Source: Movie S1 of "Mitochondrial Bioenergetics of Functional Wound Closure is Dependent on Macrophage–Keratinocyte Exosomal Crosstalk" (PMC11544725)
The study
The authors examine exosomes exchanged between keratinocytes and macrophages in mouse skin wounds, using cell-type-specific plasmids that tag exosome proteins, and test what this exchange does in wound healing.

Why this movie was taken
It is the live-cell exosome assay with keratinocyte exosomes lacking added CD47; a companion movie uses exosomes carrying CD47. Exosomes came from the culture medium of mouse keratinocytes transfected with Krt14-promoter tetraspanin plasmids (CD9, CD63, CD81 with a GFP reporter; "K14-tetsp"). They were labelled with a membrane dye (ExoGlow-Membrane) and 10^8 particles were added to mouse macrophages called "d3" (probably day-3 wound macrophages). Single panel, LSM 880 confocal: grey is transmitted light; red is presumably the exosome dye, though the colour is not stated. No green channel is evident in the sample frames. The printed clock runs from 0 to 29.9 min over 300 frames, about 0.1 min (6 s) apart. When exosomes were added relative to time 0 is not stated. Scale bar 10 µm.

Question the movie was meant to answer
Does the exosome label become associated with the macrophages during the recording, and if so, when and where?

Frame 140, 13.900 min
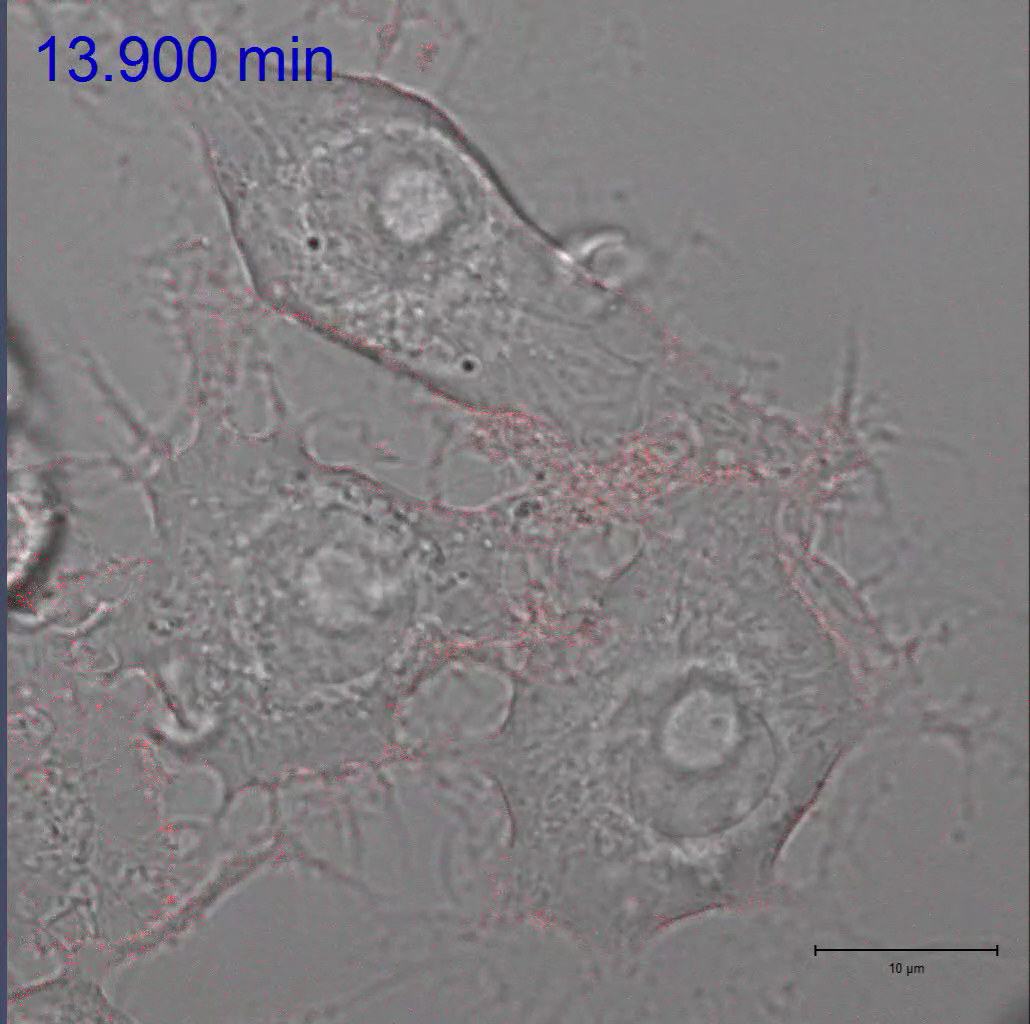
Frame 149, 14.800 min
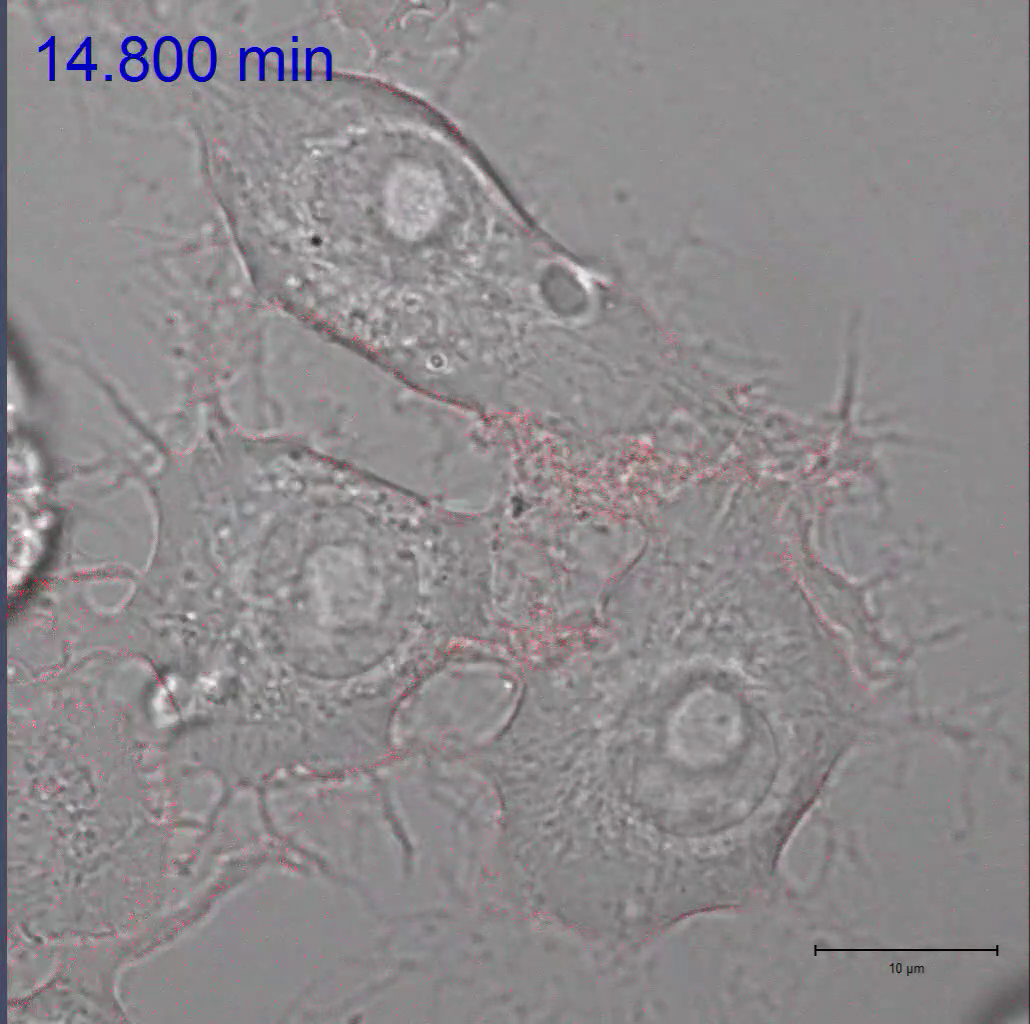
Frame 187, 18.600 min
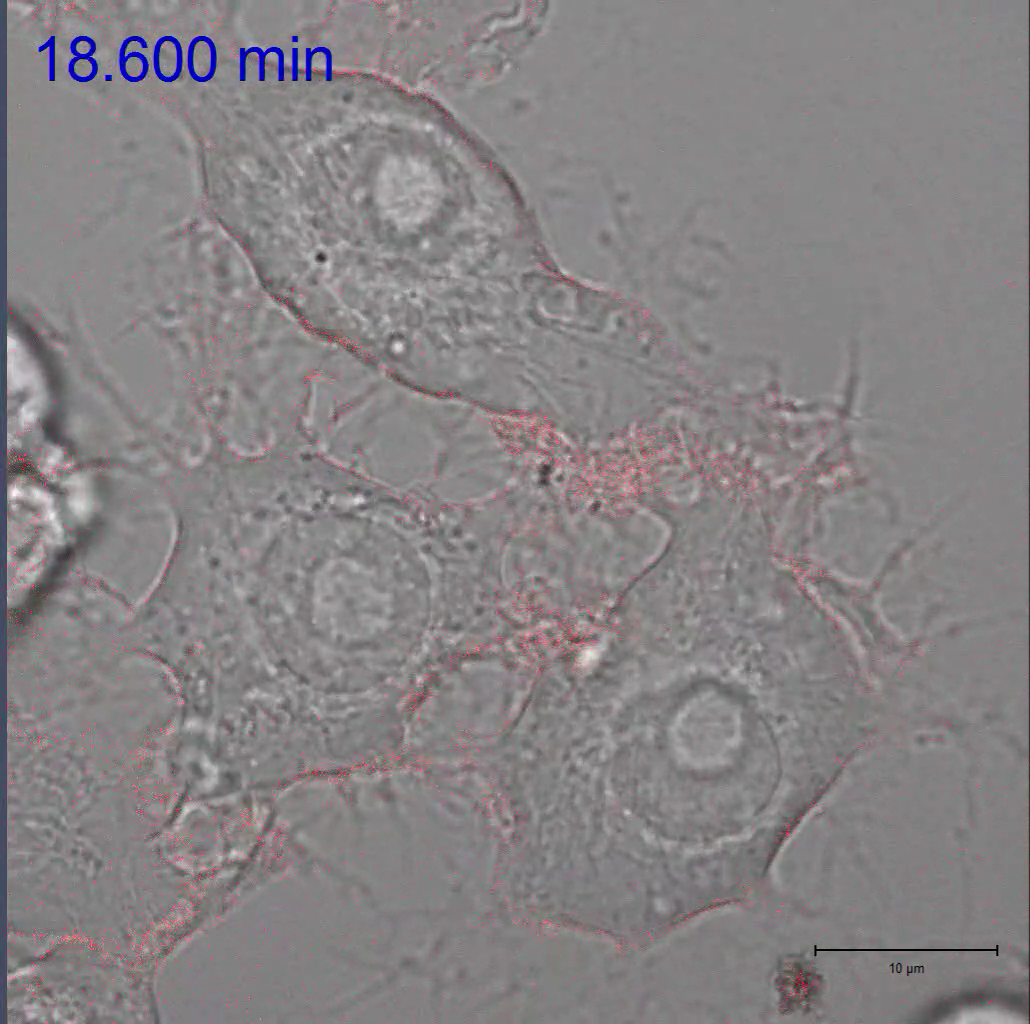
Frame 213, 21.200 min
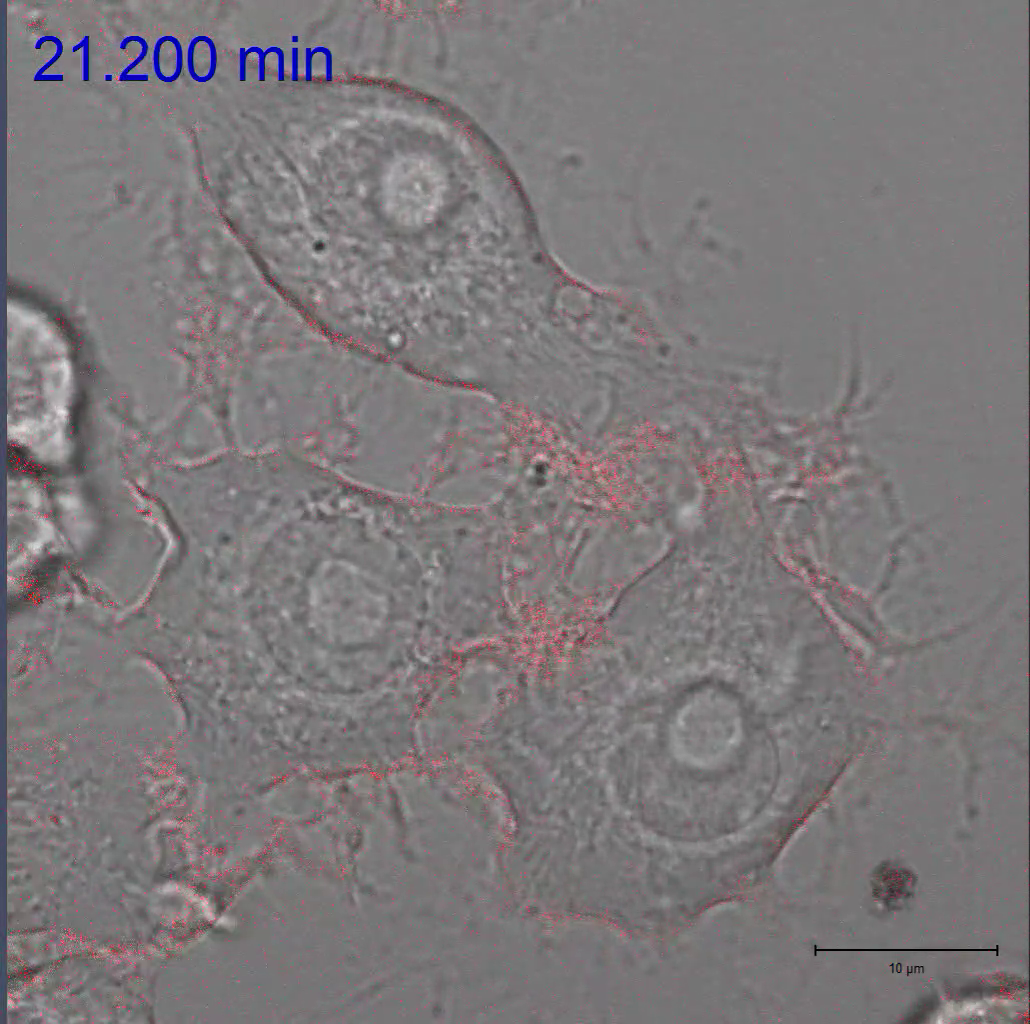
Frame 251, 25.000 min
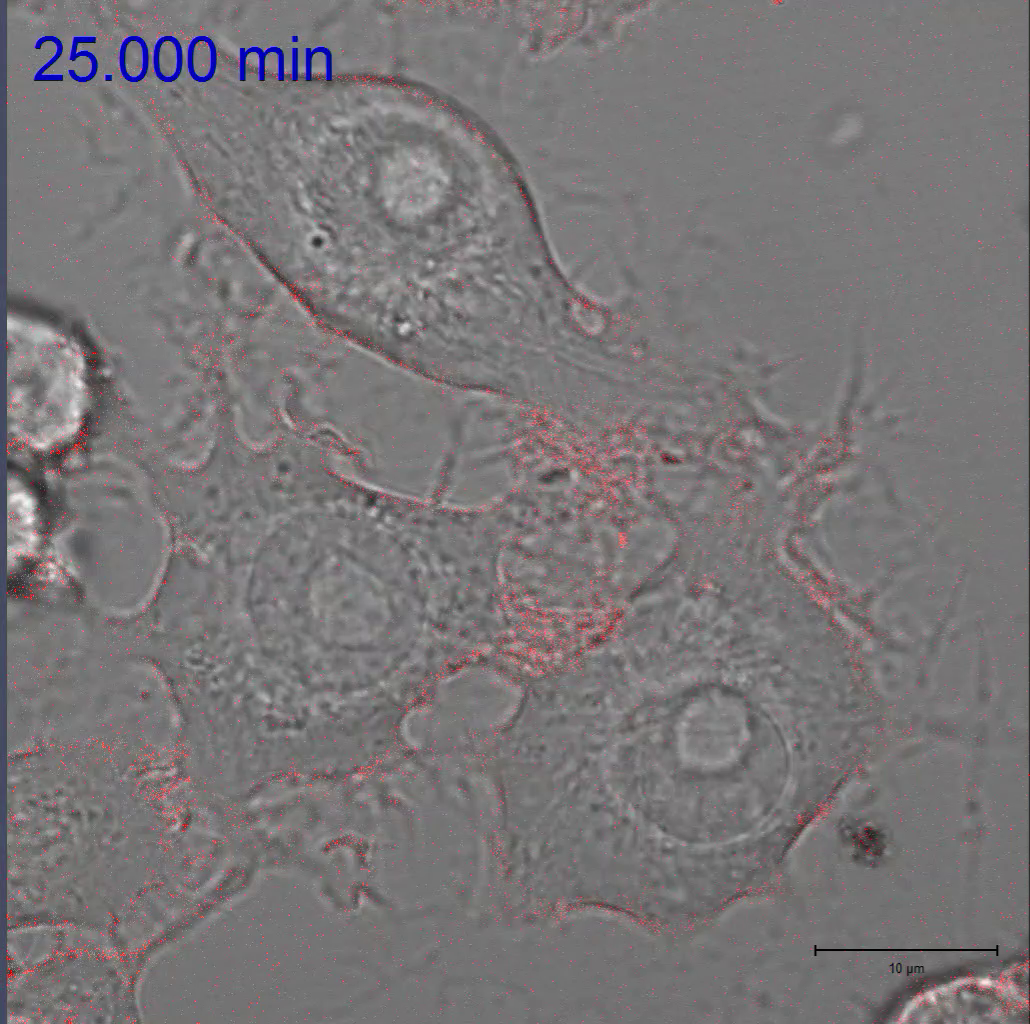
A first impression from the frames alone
The rounded cell becomes two rounded lobes with a constriction between them: possible cell division during the assay. Seen: early on a single smooth refractile arc stands beside the vesicle-rich cell, linked to the substrate and neighbours by thin straight fibres. By about 16-17 min the outline is constricted, with bright bleb-like bodies at the constriction. From about 18 min there are two lobes, and by 24-30 min two separate round outlines lie next to each other. Known: mitotic cells round up, keep straight retraction fibres, and cleave within minutes, often with blebbing. Inference: the cell the notes first called loosely attached or dying could be a mitotic macrophage that divides here, which would be unexpected in an uptake assay and would matter for wound macrophage proliferation. A second rounded cell sliding into view, or apoptotic lobulation, fits almost as well because most of the cell is outside the field.

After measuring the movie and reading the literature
A cell appears to divide during uptake movie
At the left edge of the movie one smooth round cell stretches, pinches in the middle at about 9 to 10 minutes and ends as two adjacent rounded bodies, which looks like ordinary cell division, seen once, without any DNA or death marker.

No DNA, midbody, viability or identity marker exists in this movie, and more than half of the cell lies outside the field. What follows is one event in one cell, in 1 of 2 movies.

At the left edge of Movie S1 a rounded cell does become two lobes. The first reader placed this at frames 129-300; the decisive part is earlier. For the first 4.5 min the visible outline is one arc that fits a circle of about 8 um radius to within 0.25 um, tethered by straight fibres. From frame 60 to 96 its chord at the field edge grows from 12.6 to 14.3 um while its rightward reach falls, so it is lengthening rather than sliding into view. Vertical drift is 1-2 pixels. At frames 90-97 a notch forms in the long side, and by 102-105 a separate rim closes the lower lobe; the one-circle misfit reaches 1.15 um. The upper lobe then lies almost wholly outside the field until frame 120, but its dark rim remains at the edge in 41 of 41 frames, 85-125. Two bodies with a cleft persist to the end.

As a control, a smooth round cell in S2 fits a circle to 0.03-0.08 um in 9 of 9 early frames and then flattens without forming two lobes. The fit therefore detects shape change, not division itself.

Rounding, elongation, a mid-cell furrow and two bodies is the ordinary order of late mitosis (PMC8065111), and I infer division at about 75%. Several things count against it: blebs are late, beside the cleft and on the lower lobe to the end; neither lobe shows a clear nucleus; no respreading is seen. A second cell (14%) or a dying cell (9%) remains possible.

Dye does reach the pair, but less than on other cells: 11-12% of its edge pixels are red against 24-25% elsewhere. Any idea of special exosome binding to the dividing cell is dropped. Whether exosomes influence division is untested; the cell was round at time 0.

The paper does not mention the event. Figure S5C shows both lobes at 20 min unlabelled, BrdU was used only for keratinocytes, and si_002 holds unrelated code. The nearest work films dividing J774.1 macrophages in a phagocytosis assay (PMC3430961), and day-3 wound monocytes/macrophages are known to cycle (PMC10930651). What is left as new is one probable example in a culture described as primary wound macrophages. A real event, probably ordinary division, of low novelty.

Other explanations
1. Two touching rounded cells from the start, or a second cell sliding in: about 14%. For: the upper lobe leaves and returns around frames 102-120. Against: one circle fits frames 1-45; the notch forms in a continuous rim; the upper rim never disappears at the edge. A rim is not identity, so a swap outside the field cannot be fully excluded.
2. Dying cell lobulating: about 9%. For: blebs lasting to the end on the lower lobe, no viability marker. Against: only two large bodies, no progressive fragmentation in 20 min.
3. Failed or reversible cytokinesis: an outcome of a division that cannot be excluded; the lobes come close around frames 150-165 and the cleft is then clear to the end.
4. Drift, focus or splicing: under 2%.
5. Exosomes triggering the division: untested; no untreated control, and the cell was already round at time 0.

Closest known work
PMC10930651 (passages opened): CCR2+Ly6C+ monocytes/macrophages in mouse skin wounds are found in S/G2/M on day 3 and are said to proliferate locally; mature macrophages have a low rate. Same: day-3 wound cells cycling. Differs: population flow cytometry, no filmed division.
PMC3430961 (passages opened): J774.1 macrophages filmed dividing, 30.8% in 6 h; phagocytosis could continue during attempted mitosis. Same: macrophage division in an uptake movie. Differs: cell line, yeast cargo. This is the nearest.
PMC8065111 (passages opened): elongation, equatorial furrow and polar blebs in dividing HeLa cells. Differs: cell type; blebs mostly polar.
PMC4490561 (opening only): apoptotic monocytes fragment by beaded protrusions, not seen here.
Left as new: only one probable example in a culture described as primary d3 wound macrophages.

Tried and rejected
Dye enrichment on the dividing pair: my first comparison (up to 14% against under 1%) used unmatched cell interiors; with edge pixels the pair has about half the label of other cells, so enrichment is dropped. Hull-concavity trace: broken by fibres crossing the rim; it gave 3-4 um even before the notch, so it did not separate before from after. Circle fits on the bottom-right cell: unstable radius 1.5-5.8 um, unusable. First S2 fit: contaminated by the clock; replaced by the left round cell. Daughter nuclei: not established. Division in S2: not seen. Four literature searches returned no filmed division of primary wound macrophages during exosome uptake; a limited search.

